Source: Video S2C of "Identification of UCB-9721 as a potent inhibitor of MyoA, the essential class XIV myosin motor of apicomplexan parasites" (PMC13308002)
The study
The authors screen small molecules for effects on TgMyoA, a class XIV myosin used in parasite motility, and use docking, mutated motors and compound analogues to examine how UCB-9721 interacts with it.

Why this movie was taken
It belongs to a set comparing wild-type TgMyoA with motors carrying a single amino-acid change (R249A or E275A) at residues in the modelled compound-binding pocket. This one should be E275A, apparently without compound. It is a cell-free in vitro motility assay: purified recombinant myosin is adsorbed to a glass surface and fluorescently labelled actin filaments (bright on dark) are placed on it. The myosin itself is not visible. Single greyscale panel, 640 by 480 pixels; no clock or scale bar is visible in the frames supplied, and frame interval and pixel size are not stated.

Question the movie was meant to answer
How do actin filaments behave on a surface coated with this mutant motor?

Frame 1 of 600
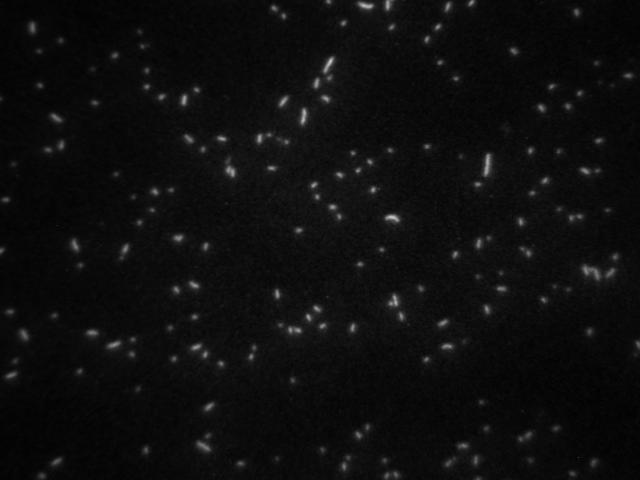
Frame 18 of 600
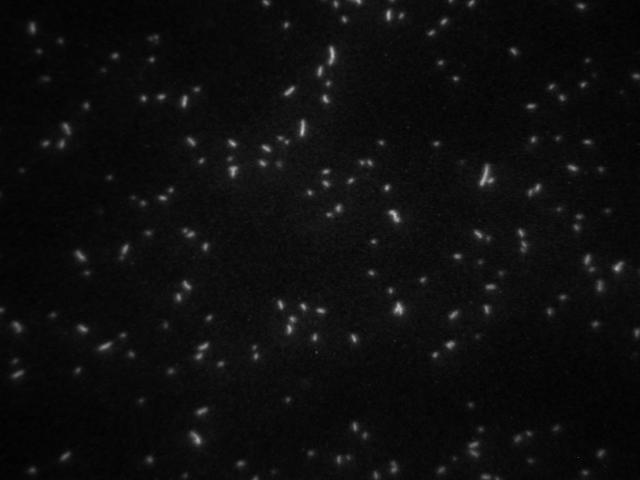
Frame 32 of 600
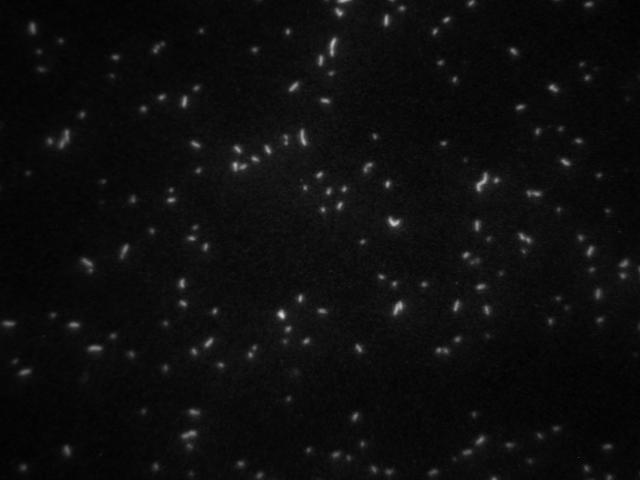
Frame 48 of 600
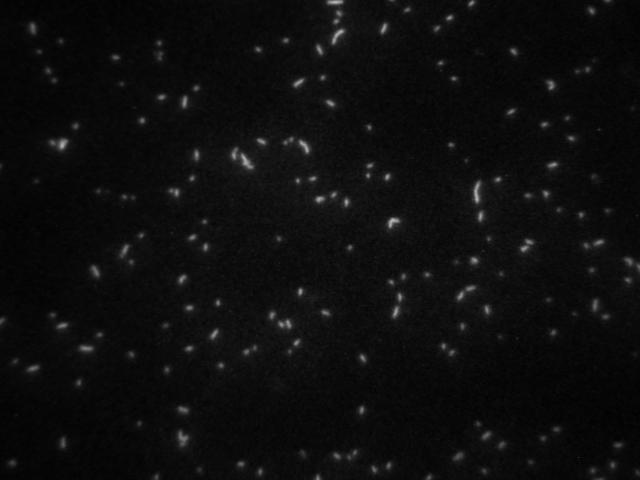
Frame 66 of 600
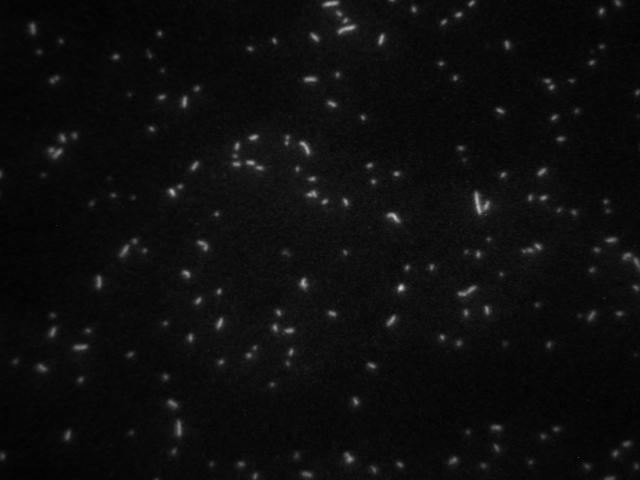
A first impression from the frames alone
The held filament's bend cycle runs in one direction, like a travelling wave or the projection of a turning helix. Frames: the filament passes through arch, slanted S, U, oppositely slanted S and arch, returning to its opening shape at about frame 60. It then repeats the first half in the same order (slant by 66-69, U by 77-82) while staying in place. A filament flapping between two buckled states could come back through the same slant. Here the two slants have opposite tilt, so the bend keeps moving toward the same end. Established: filaments pinned over motors can beat or rotate in simulations, and some other myosins twist actin about its long axis. Inference: two mechanisms fit. One is in-plane beating driven by axial push against a hold. The other, not raised in the notes, is a bent filament cranked about its axis by motor torque, whose projection would give the same four shapes. A torque component for a class XIV motor would matter for helical gliding of the parasite. It is one filament for about one and a half cycles.

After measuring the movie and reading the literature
Snagged actin filament beats like a tail, then stalls
One actin filament, held near one tip on a surface of mutant Toxoplasma motors, wagged like a small tail for about one and a half beats, its bends running from the held end to the free end, and then froze in a V shape.

Stated first: the tests that would prove motor drive or separate beating from twisting (no ATP, polarised or 3D imaging, a second example) cannot be run on these movies. What follows concerns 1 filament and 1 event.

In this assay most actin filaments glide over mutant TgMyoA, but one near the field centre is caught. The first reader said its bend cycle runs one way. For frames 1-82 that is confirmed.

The file holds only 150 unique frames, looped four times. A flexible planar curve was fitted to each. A point close to the right tip stays within 0.5 px rms while the left tip sweeps by nearly 5 px. The shape goes from arch through an S to a U, through the opposite S back to an arch, then repeats the first half. Shape phase advances 1.5 turns net, although 28% of single-frame steps go backward. Image matching without the fit gives the same order. New bends appear at the held end and move to the free end.

After frame 82 the wave stops. The filament stays a U and tightens to a V for 68 frames. That counts against a steady driven oscillator. A second catch is plausible but was not shown.

Of the two proposed mechanisms, in-plane beating fits better. Length stays at 15.7 +/- 0.5 px and brightness along the filament is similar in arch, S and U. A rigid bent filament turned about its axis would shorten edge-on and would not form opposite full-length S shapes. One measurement leans the other way: blur is slightly larger when the C-bend is small (correlation -0.42). Fast motion could explain it, and the test has no positive control, so a weak helical part stays open. The link to helical gliding is unsupported.

Motor drive is inferred. Neighbours glide at about 0.58 px/frame, and 0 of 9 held filaments on the non-moving R249A mutant bend this much; the one of equal length has a C-bend spread of 0.17 against 1.33. R249A may hold filaments more tightly than a passive surface, and relative frame rates are unknown. Full cycles were found in 0 of 4 other movies, two of them untestable.

Figure 6 and the passages read in the source paper and supplement report speeds and moving fractions, not beating; Figure 2 was not viewed. The behaviour is known in kind: PMC12056559 simulates pinned actin filaments beating, with reversals starting at the pinned end, and cites experiments that saw it. What is left as new is one example, with a class XIV motor, of an established effect.

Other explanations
1) Thermal flapping with changing holds (about 5%): against, the R249A comparison (0 of 9) and 1.5 turns net; for, a single event and 28% backward steps. No true ATP-free control. 2) Bent filament cranked about its axis by motor torque (about 3%): against, a rigid planar arc with k1 about 1.8 should project to about 0.54 of its length when edge-on (calculation, not a fit), whereas opposite, full-length S forms appear. For, weakly: sigma 2.25 px in S forms against 2.16-2.17 in arch and U, correlation with |k1| -0.42. The brightness and blur test has no positive control, so a small helical part is not excluded. 3) Two overlapping filaments (about 2%): one constant-length curve fits with R2 0.96; flux only drifts down. 4) Free gliding in a tight S path, or drift (about 2%): the right end stays within 0.5 px rms. 5) Loop or splice (under 1%): the loop is real, but the 1.5 cycles lie within frames 1-82 of 150 unique frames. 6) Other mixtures, such as a moving second contact (about 2%).

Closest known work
PMC12056559 (opened), the nearest: simulations of a single actin filament pinned at one end over motors, with fluctuation, rotation and beating; direction changes start at the pinned end; it cites experiments in which filaments pinned by surface defects or inactive motors spiral and beat, with a second defect or extended pinning proposed as the cause. Same: single filament, one held tip, reversal starting at the held end. Differs: generic motors, simulation; its cited experiments were not opened. Left as new: one example with a class XIV motor, one that stalls. PMC8728166 (abstract only): two clamped filaments coupled by motors. PMC11285820 (abstract only): follower-force beating of an elastic filament. PMC10646037 (abstract only): myosin IC turns gliding actin about its long axis, the torque precedent. PMC10185354 (keyword passages): the earlier TgMyoA motility assay; the passages read give speed and fraction moving only.

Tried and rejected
A check, the first version of the fit, printed nothing and was replaced by a check. Counting repeats at 150-frame intervals as extra cycles: rejected, file loop. Search for more beating filaments in this movie: 4 held long candidates passed the filter and only this one gave a clean cycle; of the other three, one had a poor fit and varying length (R2 0.87, 27 +/- 4 px), one had large mode scatter (k1 0.72, k2 1.44) although its ends moved only about 1 px, so that was taken as fit error, and one moved little. A second long filament near x 470 advances while it bends, so is not held. The persistence scan ranked the known filament first in the main movie and found no full cycle in the others. Simple tracking gave only 2 tracks in media-4. Calibration from the earlier paper failed. Searches for class XIV torque on actin found no paper.

